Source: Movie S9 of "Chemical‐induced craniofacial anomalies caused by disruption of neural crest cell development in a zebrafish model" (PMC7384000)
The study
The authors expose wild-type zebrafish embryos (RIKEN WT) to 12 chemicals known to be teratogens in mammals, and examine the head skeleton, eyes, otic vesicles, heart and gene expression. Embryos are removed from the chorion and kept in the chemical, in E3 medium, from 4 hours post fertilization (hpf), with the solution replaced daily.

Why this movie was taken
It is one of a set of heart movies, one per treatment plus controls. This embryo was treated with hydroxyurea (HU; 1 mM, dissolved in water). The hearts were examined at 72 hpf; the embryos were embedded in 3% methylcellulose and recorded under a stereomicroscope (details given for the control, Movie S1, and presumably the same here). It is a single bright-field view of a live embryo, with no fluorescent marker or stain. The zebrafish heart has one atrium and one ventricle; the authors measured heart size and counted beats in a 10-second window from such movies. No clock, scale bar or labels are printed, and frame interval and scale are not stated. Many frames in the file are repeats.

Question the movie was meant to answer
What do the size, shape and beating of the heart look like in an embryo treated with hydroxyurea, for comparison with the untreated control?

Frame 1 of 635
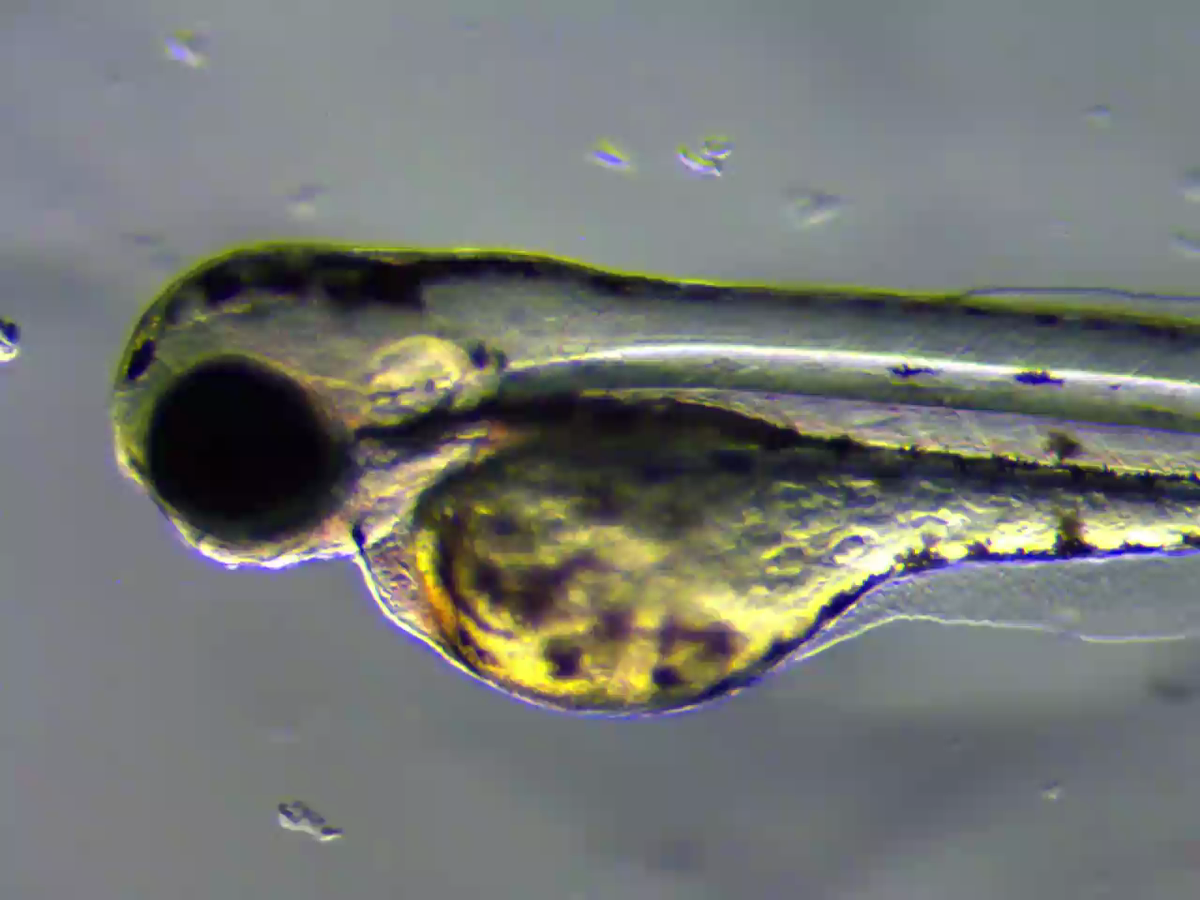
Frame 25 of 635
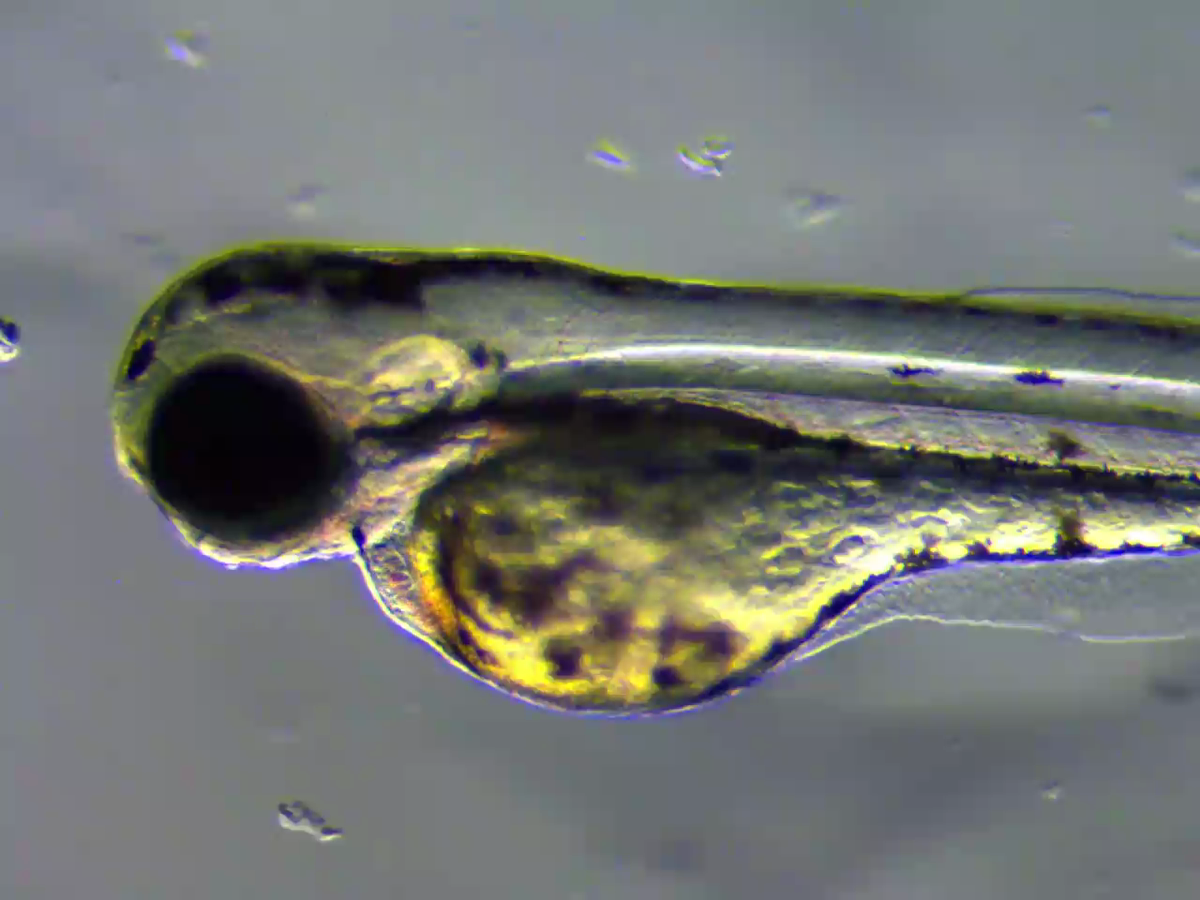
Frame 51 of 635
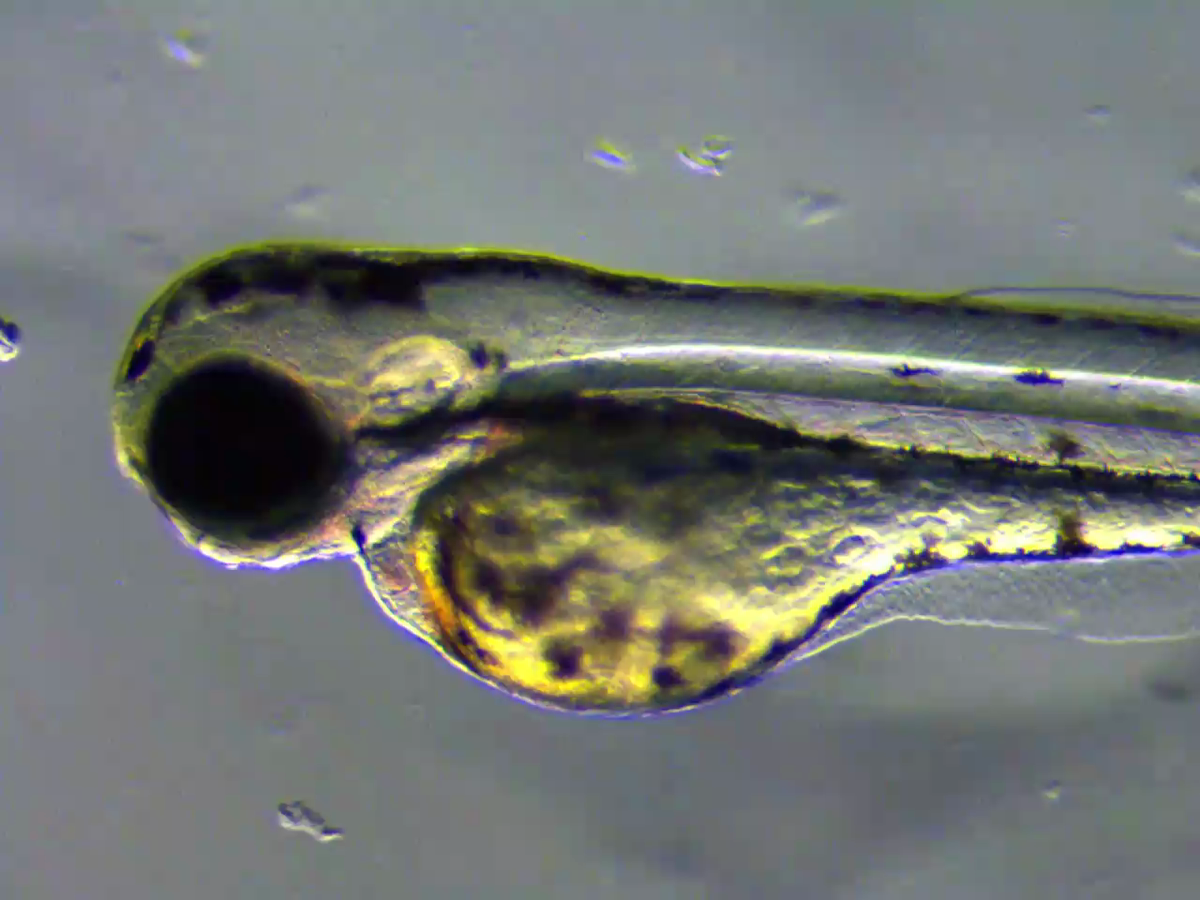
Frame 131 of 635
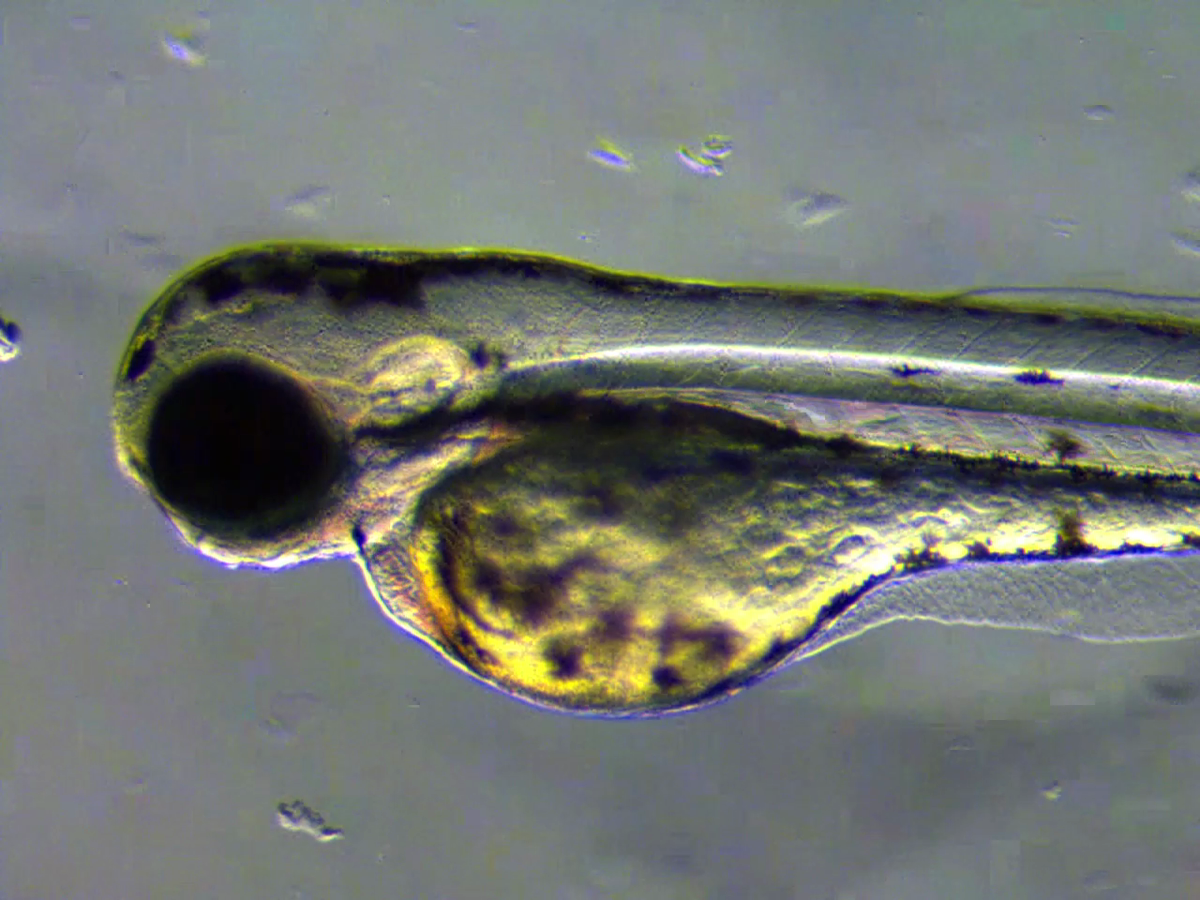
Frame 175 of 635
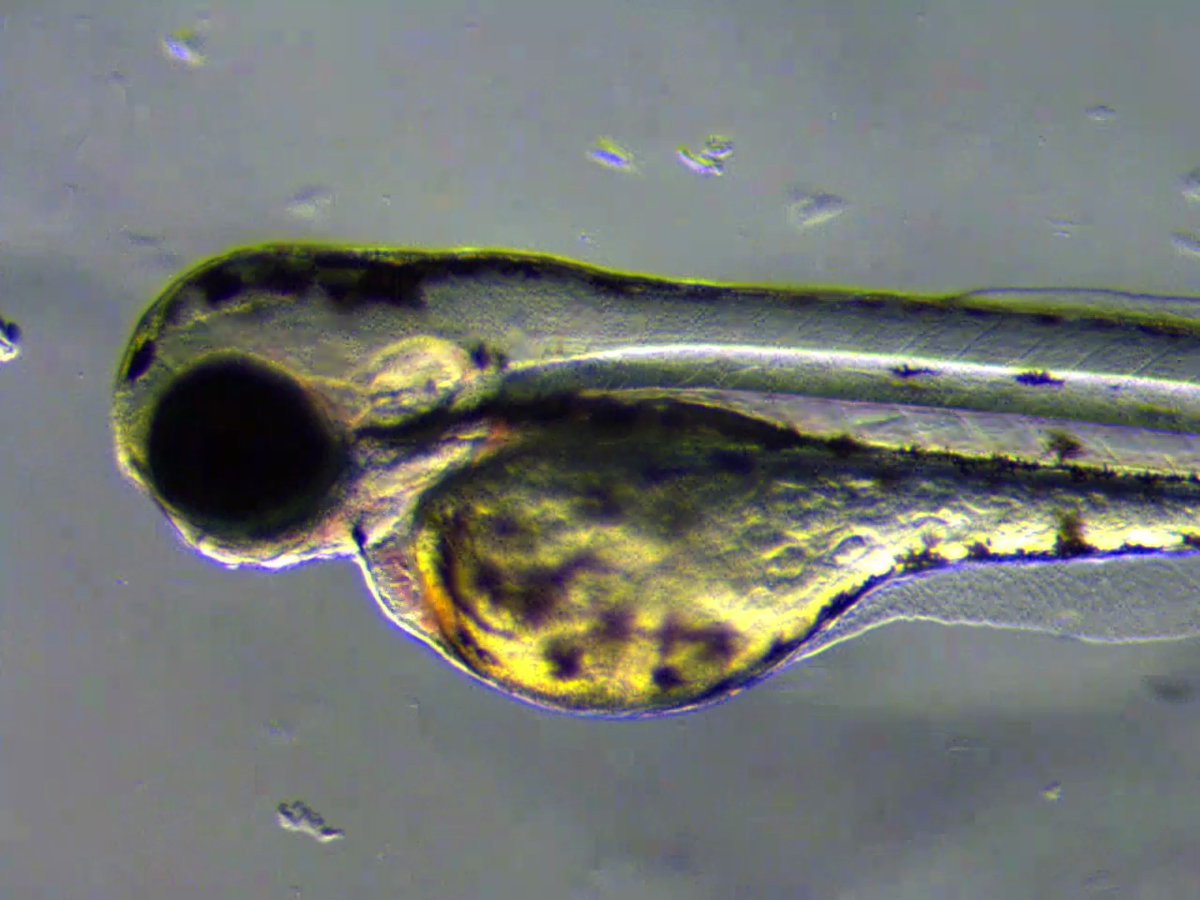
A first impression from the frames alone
Chambers lie almost in line, atrium toward the belly and ventricle toward the head, as in an incompletely looped heart. In each beat haemoglobin gathers at the belly end, passes the middle of the heart, fills the head-side chamber and leaves toward the head (e.g. 425-435, 490-501, 613-635). Chamber identity is inferred from this order. By 72 hpf a wild-type heart has normally looped, with the ventricle beside and below the atrium. Hydroxyurea could act by reducing late-added cardiac progenitors, or the narrow space between head and yolk could stop the venous end swinging back. A side view can hide left-right offset, so a tilted but looped heart is possible.

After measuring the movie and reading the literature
Drug-treated fish heart fills from belly to head
In the one hydroxyurea-treated zebrafish embryo filmed, blood moves from a pool on the belly side of the heart to one on the head side, the reverse of the up-down order in two control embryos; incomplete folding of the heart is one possible reason, but a side view of one fish cannot show the cause.

The claim that the heart is incompletely looped cannot be tested here: it needs a ventral or 3D view, a chamber marker, stage-matched controls and more embryos, and there is one hydroxyurea movie seen from the side. What can be tested is the path of the blood.

Using haemoglobin colour averaged over the beat, I find that blood in the treated embryo fills the belly end of the heart, reaches the middle about half a cycle later, then the head end and outflow. The second pool lies 36 px above the first. In two of two controls the same measurement puts it 36 and 28 px below the first. Single strong points give the same signs. So the observed order is there in 1 of 1 hydroxyurea movies and 0 of 2 controls.

Several results limit it. One phase bin in the treated heart moves 12 px between quarters, and control and S14 bins move up to 9-16 px, although the order of the pools stays. The lag along the treated heart jumps rather than rising smoothly. A wall-motion map did not agree with the colour sequence, so separate contracting chambers were not independently shown. The authors' own outlines put the control atrium behind and slightly below the ventricle, which conflicts with my control map; I did not register the two.

The layout is not specific: the thalidomide embryo, S14, looks similar, without a significantly small heart. Retinoic acid and warfarin movies were uninformative.

For the cause I favour retention of a younger arrangement through general delay, but only at 0.35. The rounded yolk and small heart fit; the paper, however, does not list hydroxyurea among treatments with smaller eyes or ears, and says heart changes exceed the change in body size. A yolk that holds the venous end down, a rotated heart, a direct effect on looping and chance variation all remain. Loss of late-added progenitors is untested. Which pool is the atrium is also uncertain, because the authors outline nearly the whole wedge as atrium; either naming leaves inflow at the belly end.

The paper plots the small heart and slow beat and draws the belly-to-head orientation in Fig 8A, without discussing position in the passages I read. The nearest published result I opened is methotrexate, another DNA synthesis blocker, which gives linear or incompletely looped zebrafish hearts. What is left as new is a single side-view example with hydroxyurea, of modest interest.

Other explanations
Causes (with delay 0.35, rough shares of 1):
1. Yolk or narrow wedge holds the venous end down: 0.25. For: wedge shape; S14 also has a large round yolk. Against: S14 has a roomier pericardium, which speaks against lack of space but not against the yolk. Untested.
2. Heart looped but rotated, or embryo rolled: 0.15. A side view cannot exclude it; roll was not measured. Against: near-lateral eye and trunk by eye.
3. Looping or growth stalled by HU itself beyond general delay, including loss of late-added progenitors: 0.15. For: methotrexate, another DNA synthesis blocker, gives unlooped hearts. Against: S14 THA shows a similar layout. Progenitors: no evidence for or against.
4. Ordinary variation between embryos, other causes or artefact: 0.10. Only one HU embryo and two controls; artefact alone under 0.03 because the beat peak is sharp and identically coded controls give the opposite order.
Separate question, chamber naming (0.25): the belly pool is mainly sinus venosus/cardinal vein, the middle pool the atrium, the ventricle a small neck. For: the authors' Fig 8A HU outline and a blood channel on the yolk edge. Against: the half-cycle lag resembles the controls' first-to-second pool lag. Both namings put the inflow at the belly end.

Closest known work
Nearest: PMC3410756 (passages opened): methotrexate, also a DNA synthesis blocker, gives zebrafish linear heart tubes or incomplete looping with S-phase accumulation. Same: organism, unlooped outcome, replication block. Differs: drug, severe axis shortening. Left as new: only the projected belly-to-head order in one HU embryo, and its resemblance to one THA embryo.
PMC12448204 (passages opened): looping angle altered by VPA, warfarin and RA from 4 hpf, with reduced cardiac progenitor markers. Same: design, looping endpoint. Differs: HU not among the chemicals listed.
PMC12410486 (passages opened): HU gives cardiac malformations, microcephaly and short fins in five strains. Same: HU. Differs: no looping or position in the passages.
PMC9231182 (passages opened): PCNB, linearised heart, longer SV-BA distance, reduced proliferation genes. Differs: chemical.
PMC7076990 and PMC8354640: search abstracts only.
PMC7384000: source, opened.

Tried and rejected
Optical-flow strain as an independent contraction test: did not agree with the redness sequence in HU and was patchy in the control, so it gives no support. Phase maps in S8 and S3: unusable. 'Chambers in line' as a sign of abnormality: rejected, since control chambers are drawn nearly in line in Fig 8A. HU specificity: rejected because of S14. General delay as the main answer at 0.6: lowered to 0.35 because HU is not among the treatments with significantly smaller eyes or ears. My earlier statement of 4-5 px stability: corrected to 12 px for one HU bin. Searches found no report of HU and heart looping in titles or openings, a limited test.

